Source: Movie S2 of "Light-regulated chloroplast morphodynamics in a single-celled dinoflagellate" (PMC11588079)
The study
The authors film single cells of this nonmotile, crescent-shaped, photosynthetic marine alga, which has a stiff cell wall, and test how its chloroplasts behave under different light intensities and illumination sequences.

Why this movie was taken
It is one of the tests with time-varying light. One untreated cell is filmed in brightfield (40x objective, greyscale, no fluorescent marker). In the authors' analysis, chloroplast material is the material darker than the background light. By the caption, white light at 7.6 mW/cm2 is given for 2.5 min at a time, with 10 min of dim red light (0.4 mW/cm2) for imaging in between; the exact time of each switch is not stated, and no light label is visible in the first and last frames. Single panel. The printed clock runs from 0.0 to 78.7 min over 493 frames, about 9.6 s per frame. Scale bar 50 µm.

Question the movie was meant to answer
Does the position, shape or area of the chloroplast material change over the light sequence, and if so when, how fast and in which direction?

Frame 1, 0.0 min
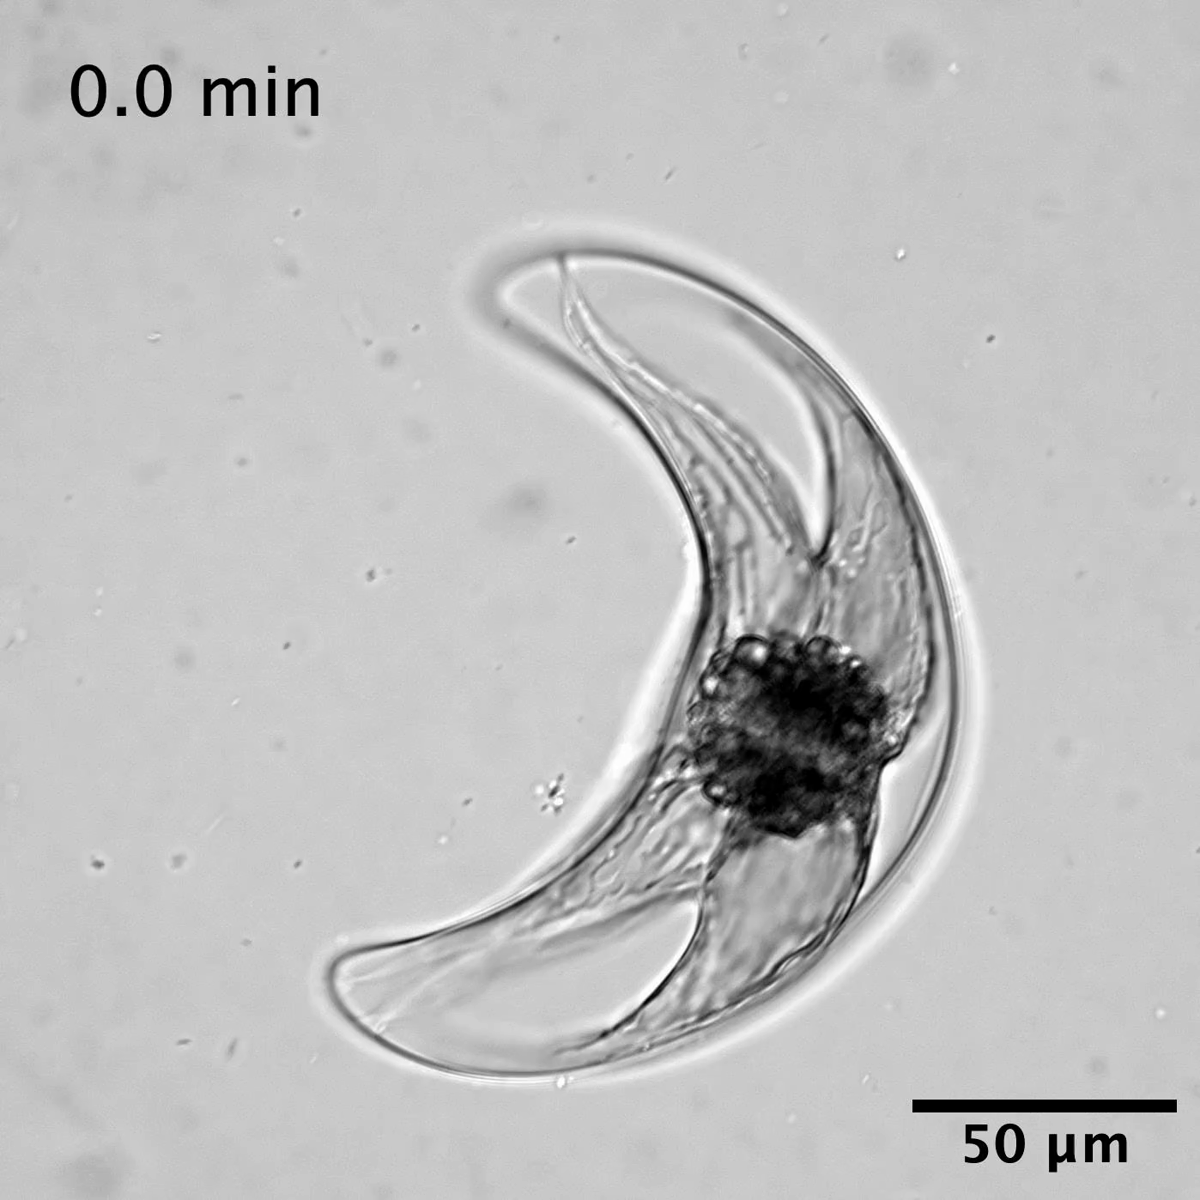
This non-swimming alga is a single photosynthetic cell, held in a fixed crescent by its stiff wall, so any rearrangement has to happen inside. Its chloroplast material absorbs light and looks dark. Most of it is packed in a lobed mass about 35–40 µm across in the middle of the crescent, but it does not stop there: grey, finely striped cytoplasm continues from this mass along both arms, as parallel dark strands between smooth clear spaces that are probably vacuole. In other cells of this species filmed in the same study, chlorophyll autofluorescence fills such arm strands almost to the tips, so the strands here probably carry chloroplast too, and the cell starts with a dense centre and an extended network.

In earlier work on *P. lunula*, chloroplasts and light-emitting organelles swap places between centre and periphery over the day (PMC7084563), and in many algae and plants strong light makes chloroplasts withdraw (PMC4853393). Spreading increases light capture, while gathering makes chloroplasts shade one another and limits photodamage. The experiment asks whether brief white-light exposures, separated by dim red light, shift this balance, and how quickly and reversibly.

The nucleus probably lies within or beneath the central mass but cannot be identified. One frame cannot tell whether the network is still moving.

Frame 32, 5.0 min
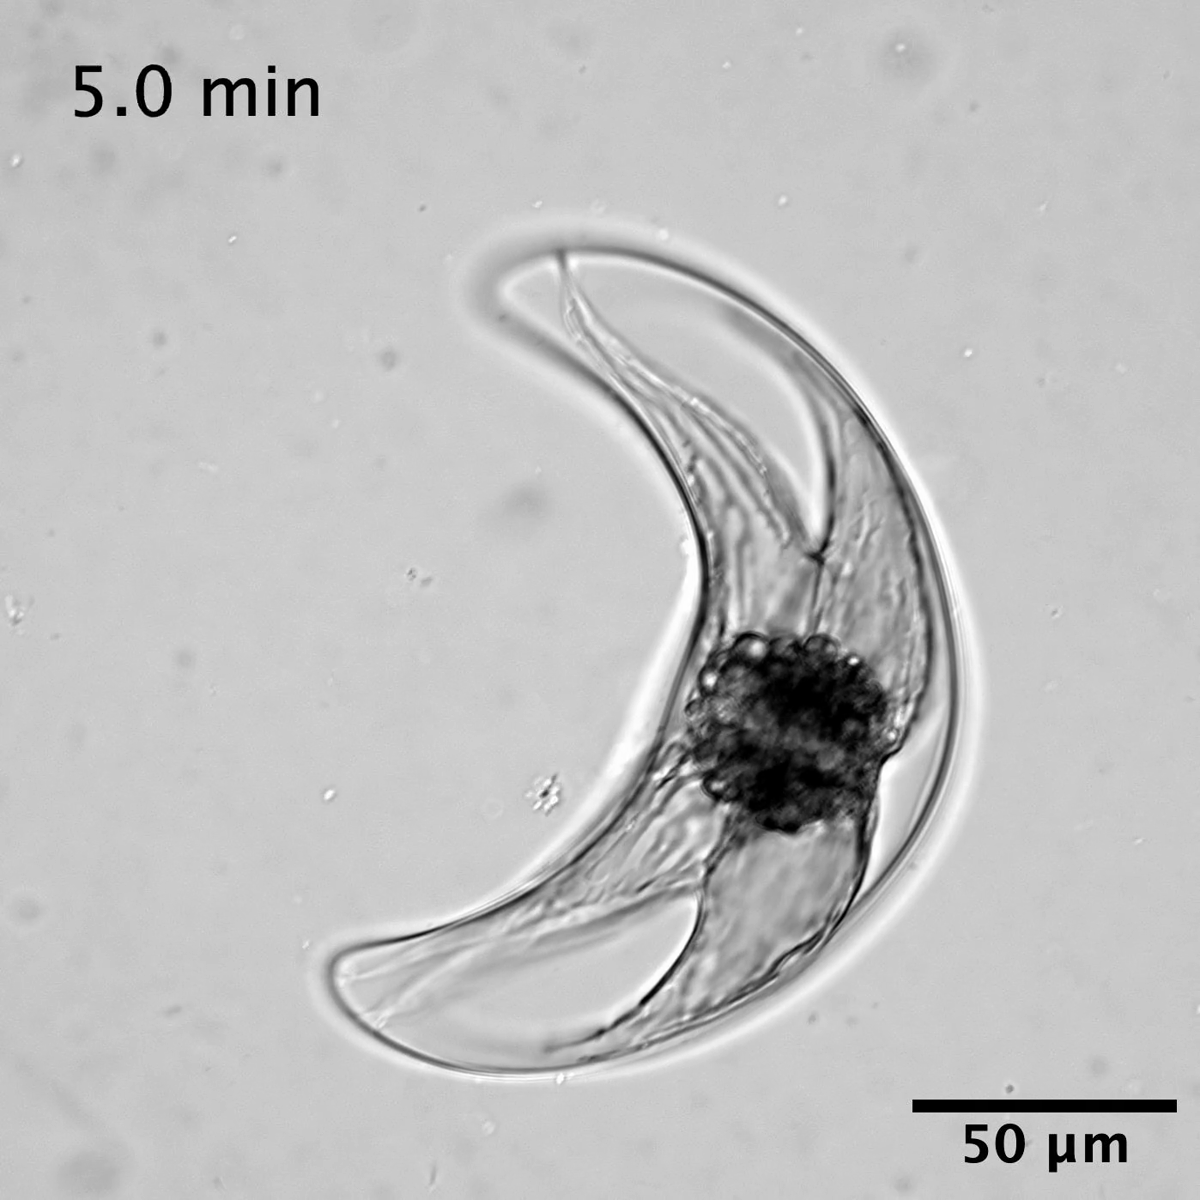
The cell holds its chloroplast network steady throughout these five minutes. The central mass keeps its place, its width of about 35–40 µm and its knobbly margin, and the dark strands in both arms keep their extent: the absorbing material in each arm stays, on average, 21–22 µm from the edge of the mass. The network is therefore neither contracting nor spreading, which settles the doubt left by the opening frame.

The cytoplasm is not frozen. Fine strands and small granules in both arms have shifted slightly while the large clear spaces and main strands stay put, which suggests ongoing small-scale transport along a stable scaffold, probably cytoskeletal. The chloroplasts seem to be held in an extended position while the cell remains active. This could be a steady state under dim red light, but no light switch can be identified here, so the stillness cannot yet be read as a lack of response to white light.

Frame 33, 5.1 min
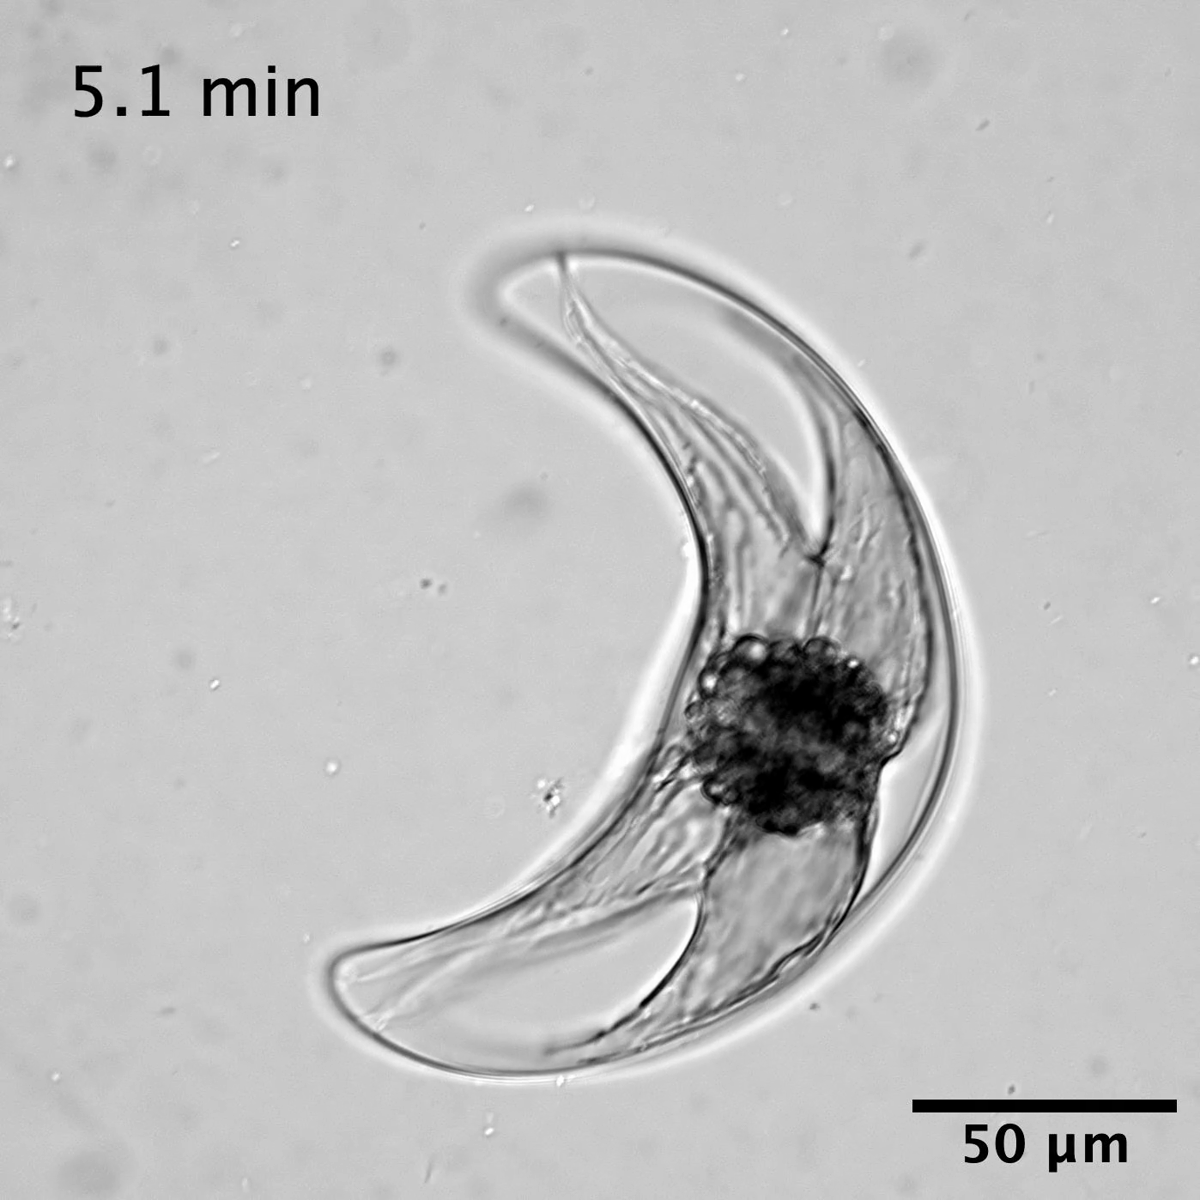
The cell holds its chloroplast network unchanged over this single step of about ten seconds. The central mass keeps its width, its knobbly margin and even the arrangement of individual lobes and bright granules along its edge, and the strands in both arms keep their course. The mass is displaced by less than half a micrometre, and the wall, strands and nearby debris shift with it, so this is a slight movement of the whole field and not chloroplast transport.

Only the fine texture of the strands and the granular cytoplasm beside the mass differs, in keeping with the small-scale traffic already noted. Whatever holds the chloroplasts extended, probably cytoskeletal strands, shows no sign of letting go. No light switch can be identified here, and ten seconds may be too short for chloroplasts to travel visibly, so this stillness says little about whether the cell has sensed a change in light.

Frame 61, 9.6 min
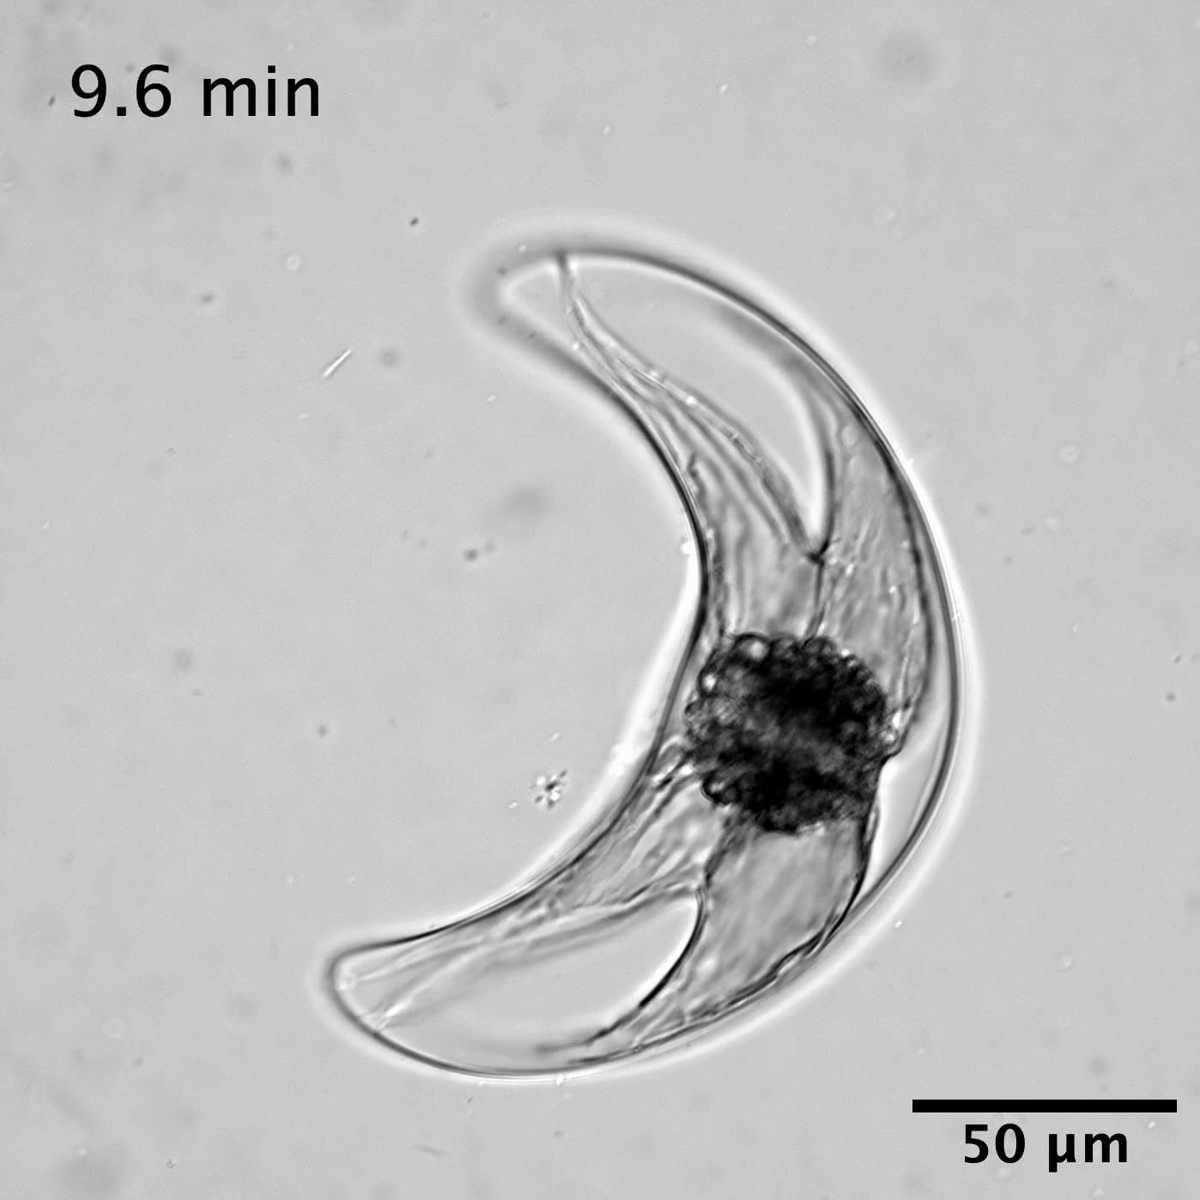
The cell still keeps its chloroplasts spread between the central mass and the arm strands, now for nearly ten minutes. The mass keeps its outline, width and even individual lobes, and the dark parallel strands toward the upper tip and the striped cytoplasm of the lower arm keep their extent. The absorbing material in the arms creeps outward by 0.3 µm at most, so there is no contraction. Small granules and fine strands go on rearranging, so the transport machinery seems to be running, and the chloroplasts are probably anchored or balanced between opposing pulls.

This makes the extended network a usable baseline for later change. It does not yet show insensitivity to white light: the 9.6 minutes so far could fit inside a single 10-minute dim red period, and no light label has appeared.

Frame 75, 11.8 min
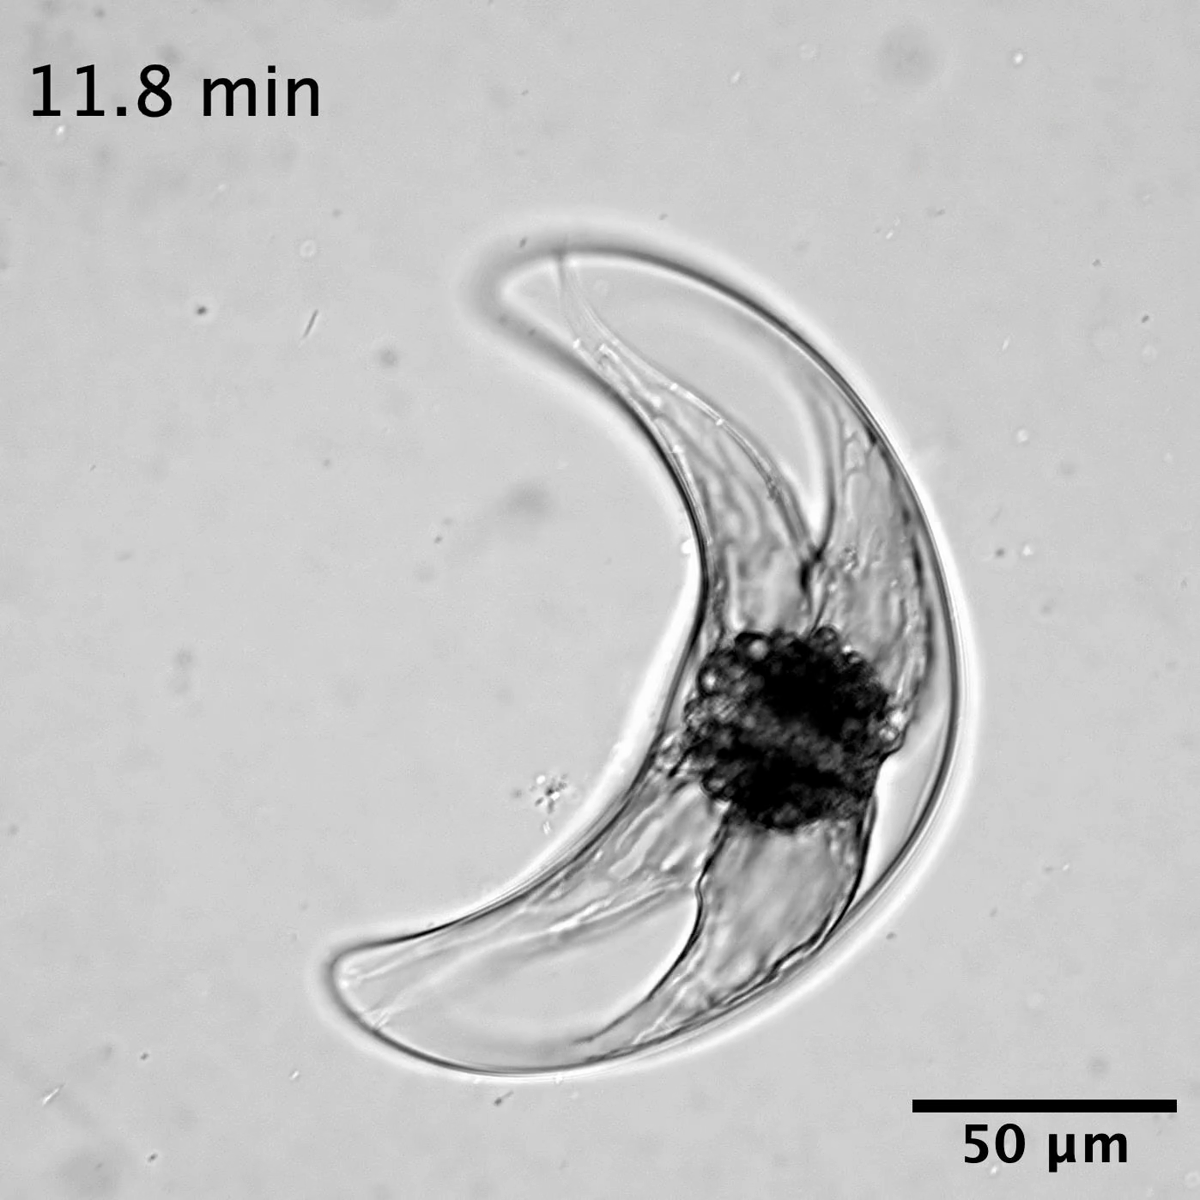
White light makes the cell pull its chloroplast network in from the arms toward the centre. The light label is present from about 9.8 to 11.7 min and gone by 11.8 min, so the earlier stillness was a dim-red baseline. For about 40–50 s nothing moves. Then the arms pale from the outside inward: 30–50 µm from the central mass the cytoplasm loses about 35% of its absorbance in both arms before the light goes off, and the lower tip about half. Meanwhile the zone within 15 µm of the mass darkens by 4–9%, its rim by about 20%, and the mass itself darkens. Loss far out and gain near in, all under the same white light, means transport toward the centre and not fading or the lamp switch. The average position of the absorbing material in the arms moves inward by 2–3 µm, at about 2 µm per minute at its fastest.

The coarser network with wide pale gaps is the form this retraction takes, as dark strands shorten, thicken and merge between the upper vacuole and the mass. The outline of the mass, already in red light again, encloses about 13% more dark area than before the pulse, so it is receiving material. This resembles strong-light avoidance, probably driven along cytoskeletal tracks that are not visible here. In another cell of the study, the same light kept on for 15 min emptied the arms, so this pulse probably ends the contraction early.

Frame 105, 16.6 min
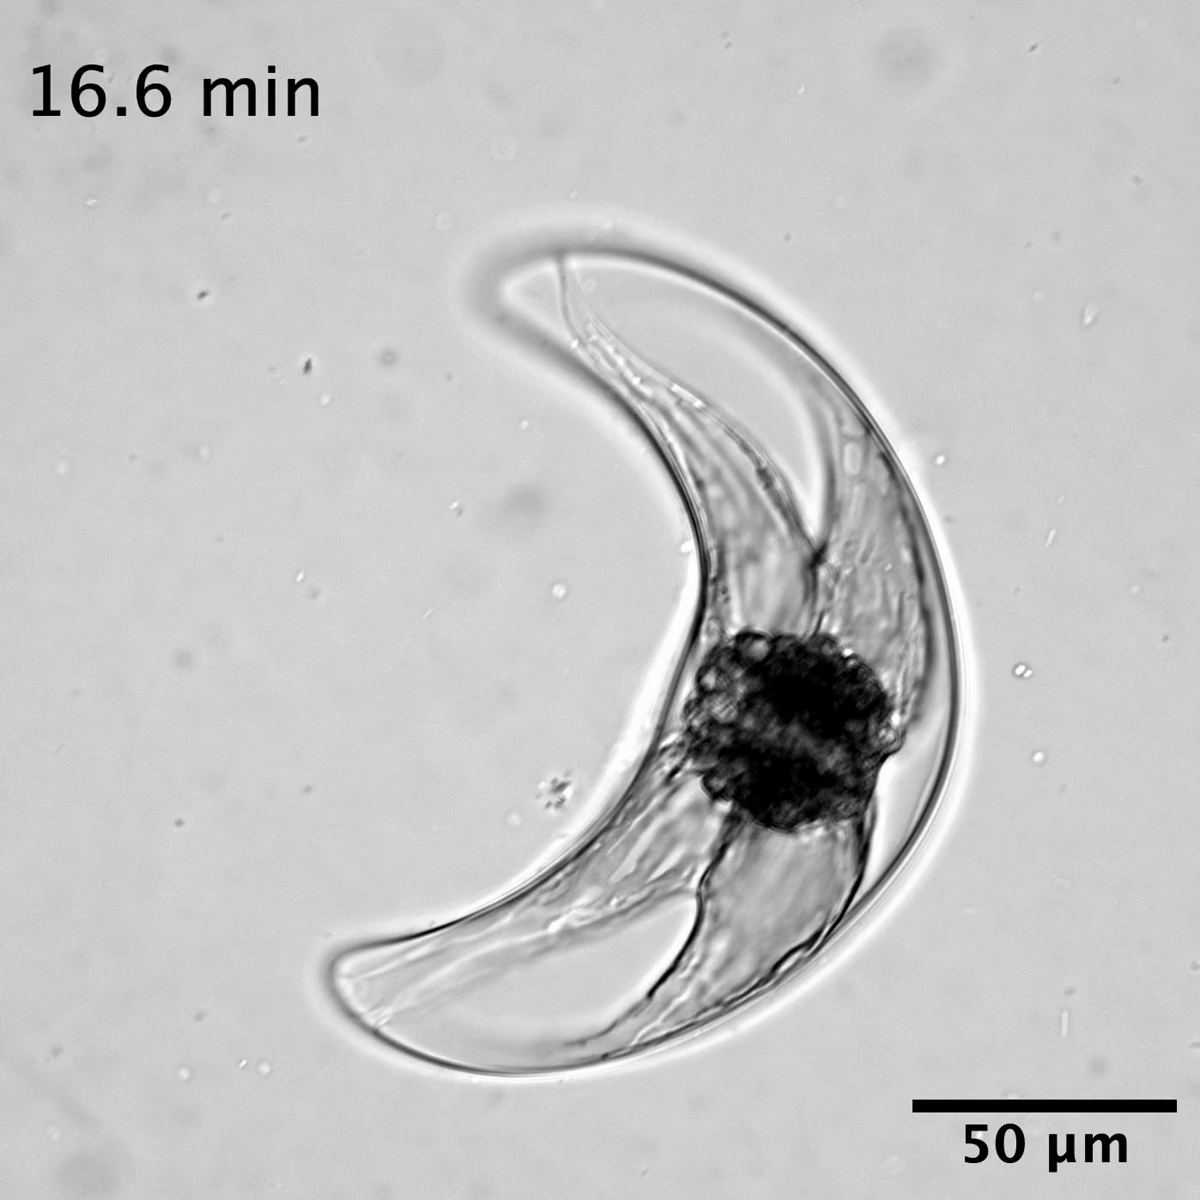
Back in dim red light, the cell stops the retraction and slowly lets its chloroplast network out again. For roughly the first minute the arms stay as pale as the pulse left them, so the inward pull ends promptly without reversing at once. Then the zone 30–50 µm from the central mass darkens again in both arms, regaining about a third to a half of its loss by 16.6 min, while the rim of the mass pales. The coarse, gapped network below the upper vacuole gives way to finer, more closely spaced strands, and the thickened junction at the vacuole's base narrows, as expected if the gathered material redistributes outward.

The central mass keeps its place and sheds only a few percent of its dark area; a small lobe on its upper edge draws in, leaving that margin slightly smoother. Re-extension is far slower than retraction, perhaps because contraction is actively pulled, while spreading depends on slower regrowth or transport along the tracks. The relocation after one brief exposure is thus partial and reversible.

